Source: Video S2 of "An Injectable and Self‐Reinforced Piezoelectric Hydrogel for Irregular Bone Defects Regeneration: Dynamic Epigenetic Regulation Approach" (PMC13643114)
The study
The authors make a hydrogel from silk fibroin, tyramine-modified carboxymethyl cellulose and MXene-cellulose nanofibres, which produces a voltage when compressed. They culture bone marrow stromal/stem cells (BMSCs, apparently rat) in the centre of a ring of this gel. Only the gel is compressed, not the cells.

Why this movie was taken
It appears to belong to the live time series of intracellular calcium. BMSCs are loaded with Fluo-4 AM, a dye whose green fluorescence rises with calcium, and imaged continuously. Conditions in the calcium experiments include gel with or without compression, and with or without the calcium chelator BAPTA; which one is shown here is not stated. Single panel, one green channel, 100 frames of 512 by 512 pixels. No clock, frame interval or scale bar is given.

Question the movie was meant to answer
Does the intracellular calcium signal of BMSCs change over time in this condition, and if so, how and in which cells?

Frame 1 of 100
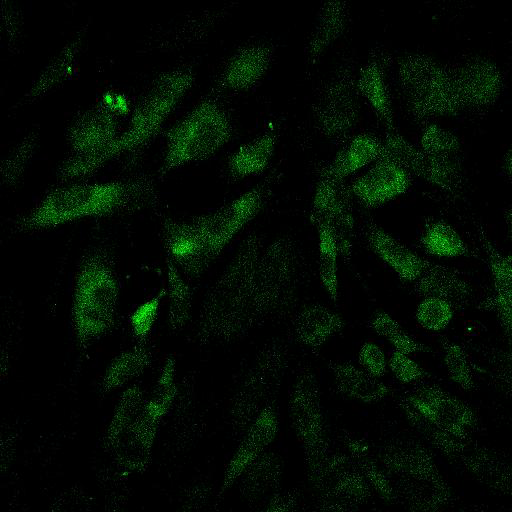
Bone marrow stromal cells normally hold cytosolic calcium near 100 nM, about ten-thousand-fold below the medium, by pumping it out across the plasma membrane and into the endoplasmic reticulum. Opening membrane channels, or releasing that internal store, therefore produces a rapid rise, which in other work on these cells can feed into osteogenic signalling. Here the surrounding gel ring, not the cells, would be compressed, so any response should come from its electrical output, perhaps through voltage-gated channels. Whether this dish is compressed or BAPTA-treated is not stated.

At the start, most cells look to be at or near rest: the population of spindle-shaped and broadly spread cells, with some compact or rounded ones, gives weak, diffuse Fluo-4 signal that varies from cell to cell. Several cells show a dimmer oval, probably the nucleus, within brighter cytoplasm, and one rounded cell has a bright rim. A small tapered cell and a patch inside a polygonal neighbour are brightest. They may hold more calcium, but Fluo-4 is not ratiometric, so thickness and dye loading could explain this equally well; the brightest specks may be dye trapped in organelles or debris. A single frame cannot separate these, so each cell's change from this level is the useful measure.

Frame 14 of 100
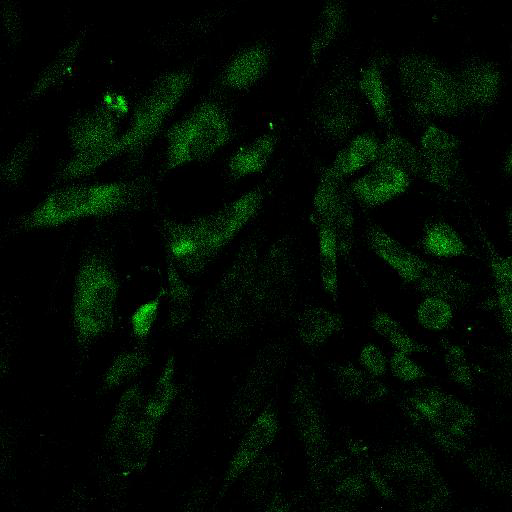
The stromal cells make no calcium transient: through frame 14 no cell rises and recovers beyond noise, and no wave passes between neighbours. Calcium entry and leak from the stores are therefore probably being matched by pumping back out of the cytosol. Their Fluo-4 signal is not flat, however. It falls by about 7% across the field, and unevenly: the rounded cell with the bright rim loses about a sixth and its compact neighbours about a tenth, while the broad cell and the spread cells around it hold nearly level. Bleaching alone should dim similarly lit cells alike, so uneven focus, dye loss or a real fall in calcium may add to it.

The small tapered cell and the patch in its polygonal neighbour stay brightest in the same places. That argues against a brief calcium spike caught at the start, since spikes normally decay, and fits a fixed cause such as thickness, dye loading or dye held in an organelle, although a lasting calcium elevation is still possible. The quiet could mean that stimulation has not begun, is absent, or is blocked by BAPTA. With no known frame interval, transients shorter than the sampling could also be missed.

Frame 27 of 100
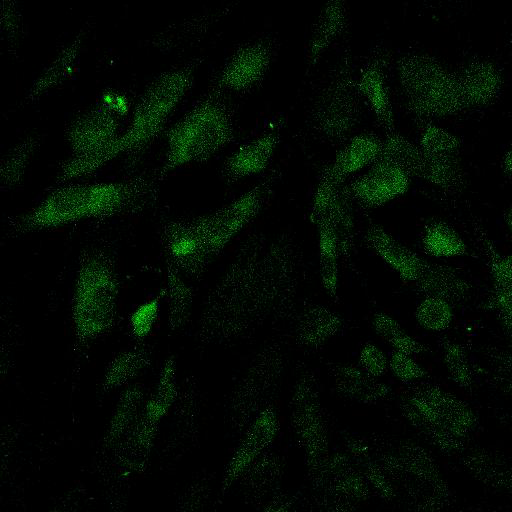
The stromal cells still show no calcium transient through frame 27, and no signal spreads to a neighbour, so influx and extrusion still appear broadly balanced. The Fluo-4 fading continues and separates the cells further: the rounded cell keeps only about two-thirds of its starting signal, while the broad cell has lost about 5%. The oval cell beside the broad one has instead risen slowly by about 10%, and a narrow cell nearby by a similar amount. A calcium transient in this kind of cell would normally be larger and fall back, so a small change in how much of each cell lies in focus is likelier, though a modest calcium rise is not excluded.

The tapered cell and the patch in its polygonal neighbour fade by an eighth to a sixth from the start, close to the field as a whole, so they behave like the other cells rather than like the tail of a transient.

Nuclear ovals have not changed measurably in this interval: nucleus and cytoplasm keep their ratio in the broad, elongated and tall cells, which gives no sign of calcium entering the nucleus. The quiet does not distinguish an unstimulated dish from one where BAPTA blocks the response, or from cells that have yet to respond.

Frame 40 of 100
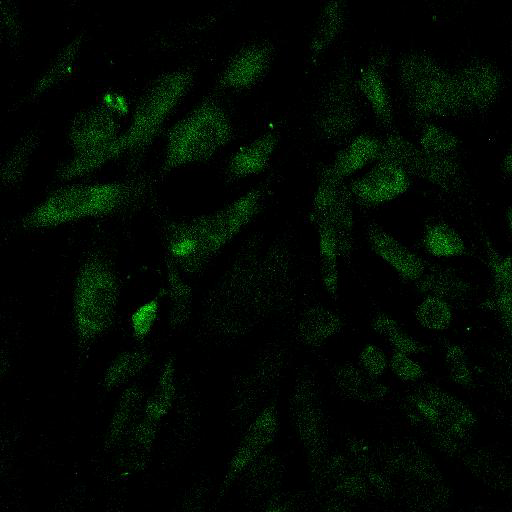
The stromal cells make no calcium transient through frame 40, and neighbours show no coordinated rise. The oval cell beside the broad one drops back to within about 3 to 5% of its starting signal, completing a slow, shallow rise and fall. It is too small to call calcium release, and the narrow cell nearby dips in the same interval, as a small focus change would cause.

The cells keep their positions and outlines, but not all their Fluo-4 signal. The field has lost about a fifth since the start, and the rounded cell more than two-fifths, without spreading or retracting. Fluo-4 is trapped only after esterases inside the cell cleave its AM group, so cells that still hold most of their signal probably have intact membranes. For the rounded cell and its dimming neighbours that is less certain: export of the dye by anion transporters or a leaky membrane would look the same as bleaching or falling calcium. With no visible migration or retraction, the interval is probably short relative to cell movement.

The nuclear ovals keep almost the same contrast with the cytoplasm, giving no sign of a shared calcium response in the nuclei.

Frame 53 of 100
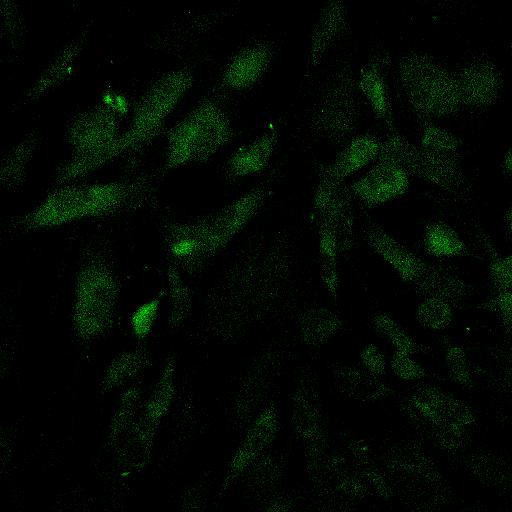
The stromal cells pass the movie's midpoint without a detectable calcium transient. Between frames 40 and 53 no cell rises and recovers, and none starts a signal that neighbours take up. Fluo-4 fades by a further 8%, so the field has now lost more than a quarter. The loss depends on where a cell lies rather than on its shape: cells around the broad and elongated cells keep about 85% on average, while those around the rounded cell keep about 60%, and the rounded cell itself less than half. A smooth trend across the dish fits a tilted or drifting focal plane, perhaps with bleaching, better than each cell lowering its calcium independently.

In other work, unstimulated mesenchymal stromal cells often show spontaneous calcium oscillations, driven by IP3-triggered release from the endoplasmic reticulum and amplified by entry through the membrane. Each cell keeps its own rhythm; one fat-derived cell fired about every two minutes [PMC4999807], and some cells never fired in 20 minutes [PMC5397732]. None is visible here. The recording may be short relative to that rhythm, these cells may be quiescent, or BAPTA may be buffering the release.

The bright patch in the polygonal cell persists in place, as dye held in an organelle would.

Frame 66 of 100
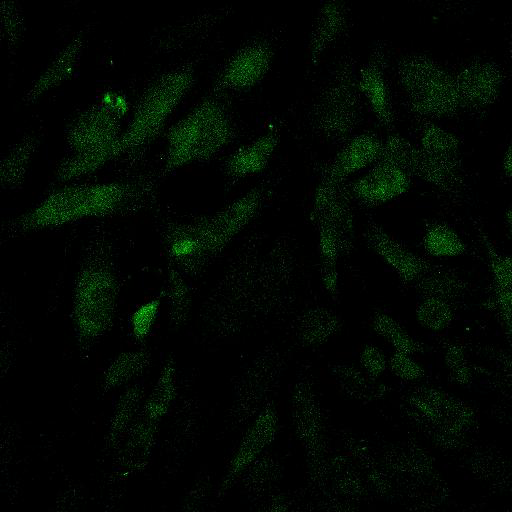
The stromal cells stay without a calcium transient for about two-thirds of the recording. Between frames 53 and 66, neither the spread cells nor the compact cluster rises and recovers, and no neighbours brighten in sequence.

This also argues against a large, sustained response. When channels stay open, or emptied stores trigger prolonged entry, calcium usually settles on a raised plateau, which even widely spaced frames should catch. The only steady gain is in one faint cell at the field's edge, which has climbed by about a fifth since the start. It lies on the side where cells fade least, so a focus change could explain it. Brief spikes between frames remain possible, and the ongoing fading, about a third of the field's signal by now, could hide a slow, modest rise in other cells.

The tapered cell and the patch in its polygonal neighbour remain bright in place. In the broad cell the cytoplasm dims while the nucleus keeps its signal, so the nuclear oval stands out less. That is not calcium rising in the nucleus; the cytoplasm is losing signal faster, through focus, bleaching or loss of dye from organelles around the nucleus. Whether stimulation is absent, ineffective or blocked by BAPTA remains unresolved.

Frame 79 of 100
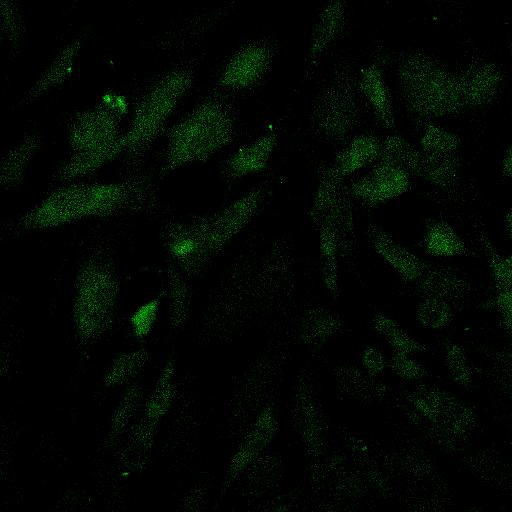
The stromal cells still show no calcium transient. Between frames 66 and 79 neither the spread cells nor the compact ones rise and recover, and no neighbours respond in sequence.

The missing pattern is informative. A voltage from the compressed gel ring should reach many cells almost together, perhaps more strongly near the gel, so channel opening would probably appear as a synchronous or graded rise. A wave passed through gap junctions or released ATP would instead spread outward from one cell. Neither appears, although brief events between frames could be missed and the gel's position is unknown. There is a graded change across the dish, but it is a slow loss of Fluo-4 signal, not a rise.

That loss continues a little more slowly, about 6% over this interval. The rounded cell is down to about 30% of its starting signal, yet its rim and centre dim almost in proportion, so it has not simply redistributed calcium from rim to centre. In the tall cell the nuclear oval has gradually become less distinct, because its cytoplasm fades faster than its nucleus. Lack of stimulation, an ineffective stimulus and BAPTA buffering all remain possible.

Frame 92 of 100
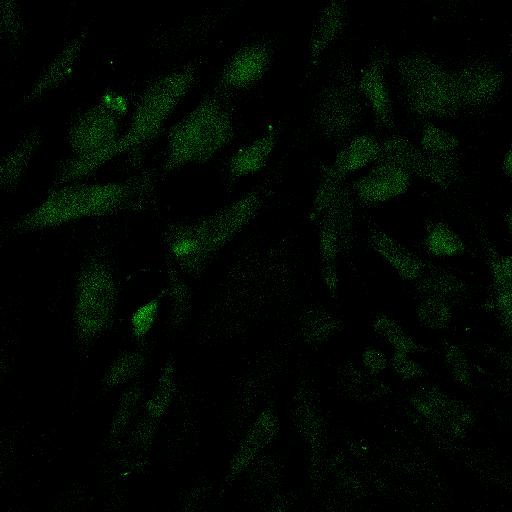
The stromal cells reach the last tenth of the recording without a calcium transient. From frame 79 to 92 neither the spread nor the compact cells rise and recover, and the brighter and dimmer cells keep nearly the same ranking. A delayed response, such as slow channel activation or gradual calcium accumulation under repeated stimulation, could lift some cells above their neighbours. No such lift appears, but without a frame interval the recording may simply be too short for one.

Fluo-4 keeps fading, by about 6% overall, most around the rounded cell and least around the broad cell. The rounded cell is now at about a quarter of its starting signal. Its rim and centre still dim in proportion, which fits bleaching, dye loss or falling calcium throughout the cell at least as well as a simple move out of focus, which would probably alter the ring.

The quiet also cannot show whether these cells are able to respond. An agonist such as ATP, or an ionophore, would test whether the stores and dye still work. An unstimulated dish, an ineffective stimulus and BAPTA therefore remain possible.

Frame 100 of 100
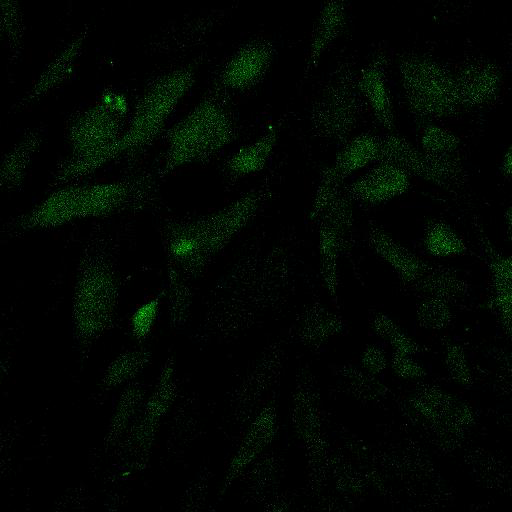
The stromal cells end the recording without a calcium transient: from frame 92 to 100 no cell rises and recovers, and no signal passes between neighbours. Fluo-4 falls by a further 3 to 4%, and the nuclear ovals change little in this short interval, so there is no sign of calcium entering the nucleus.

For the movie's question, the answer here is no detectable calcium response, on top of a large, uneven loss of signal. The field has lost about 44% since the start. The rounded cell keeps about a fifth and many cells around it 30 to 50%, while most spread cells around the broad cell keep 70 to 100%, so the order of bright and dim cells has shifted. One faint cell at the field's edge ends about a fifth brighter, through a slow climb without recovery. The smooth trend across the dish fits tilted focus plus bleaching best, but dye loss or falling calcium in some cells is not excluded.

The tapered cell and the patch in its polygonal neighbour lose about a third of their signal yet stay brightest, which fits thickness, loading or trapped dye, though chronically raised calcium is not excluded. The lack of transients would suit an uncompressed or BAPTA-treated dish, but does not identify either.

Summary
Bone marrow stromal cells keep cytosolic calcium low by pumping it out of the cell and into the endoplasmic reticulum. Opening channels or releasing that store would raise Fluo-4 signal. The study's stimulus would act through the compressed gel's voltage, not by squeezing the cells.

Here, no cell shows a clear transient, large plateau or spreading wave from frame 1 to 100; real times are unknown. The cells keep their positions and outlines. Instead, Fluo-4 signal fades steadily, by about 44% over the field. The loss follows position rather than cell shape: cells around the rounded cell keep about 20 to 50% of their signal, while most around the broad cell keep 70 to 100%. The small tapered cell and the patch in its polygonal neighbour fade by about a third but stay brightest, probably through thickness, loading or trapped dye.

A second recording from the same study (Video S1) also fades without large transients, and its fading runs in the same direction across the field. That points to a shared optical cause, such as tilted focus, with bleaching, more than to a biological difference between these cells. Dye loss or falling calcium remains possible.

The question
The movie answers this partly. No cell-sized region rises by half above its own recent level at any time. In another recording of the study (Video S3), about two-thirds of such regions do, some severalfold and often for several frames, so the dye and sampling can register transients in these cells, if both were recorded alike. The exceptions here are small and slow: the oval cell beside the broad one rises about 10% and returns by around frame 40, and one faint cell at the field's edge climbs by about a fifth. Both lie where cells fade least, so focus could explain them. Fluo-4 intensity alone cannot show whether calcium fell in the fading cells. The lack of transients suits an uncompressed or BAPTA-treated dish, but also an ineffective stimulus, so it identifies no condition and does not test the gel.

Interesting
1. The rounded cell falls to about a fifth of its starting signal, one of the largest losses in the field, while its rim and centre dim almost in proportion. Much of the loss is shared with its neighbours, but it may also be losing dye through transporters or a damaged membrane, or lowering its calcium. The fading is certain; the cause is not. Z-stacks, a calcium-insensitive co-dye, probenecid and a viability dye would separate these.

2. Nuclear ovals become less distinct in several cells because the cytoplasm fades faster than the nucleus. In the broad cell the nucleus holds its signal while the cytoplasm loses about a quarter; in the tall cell both fade, the cytoplasm more. Dye leaving or bleaching in perinuclear organelles would do this, as would a shift of focus. I am fairly sure of the trend, not of the cause. A nuclear stain with z-stacks, or nuclear and cytosolic genetically encoded sensors, would test it.

3. The bright patch in the polygonal cell fades less than the rest of that cell, which loses about half. It may be dye in an organelle, a thick region or an overlapping cell; I favour trapped dye only weakly. Mitochondrial, ER and lysosomal markers with z-stacks would distinguish these.

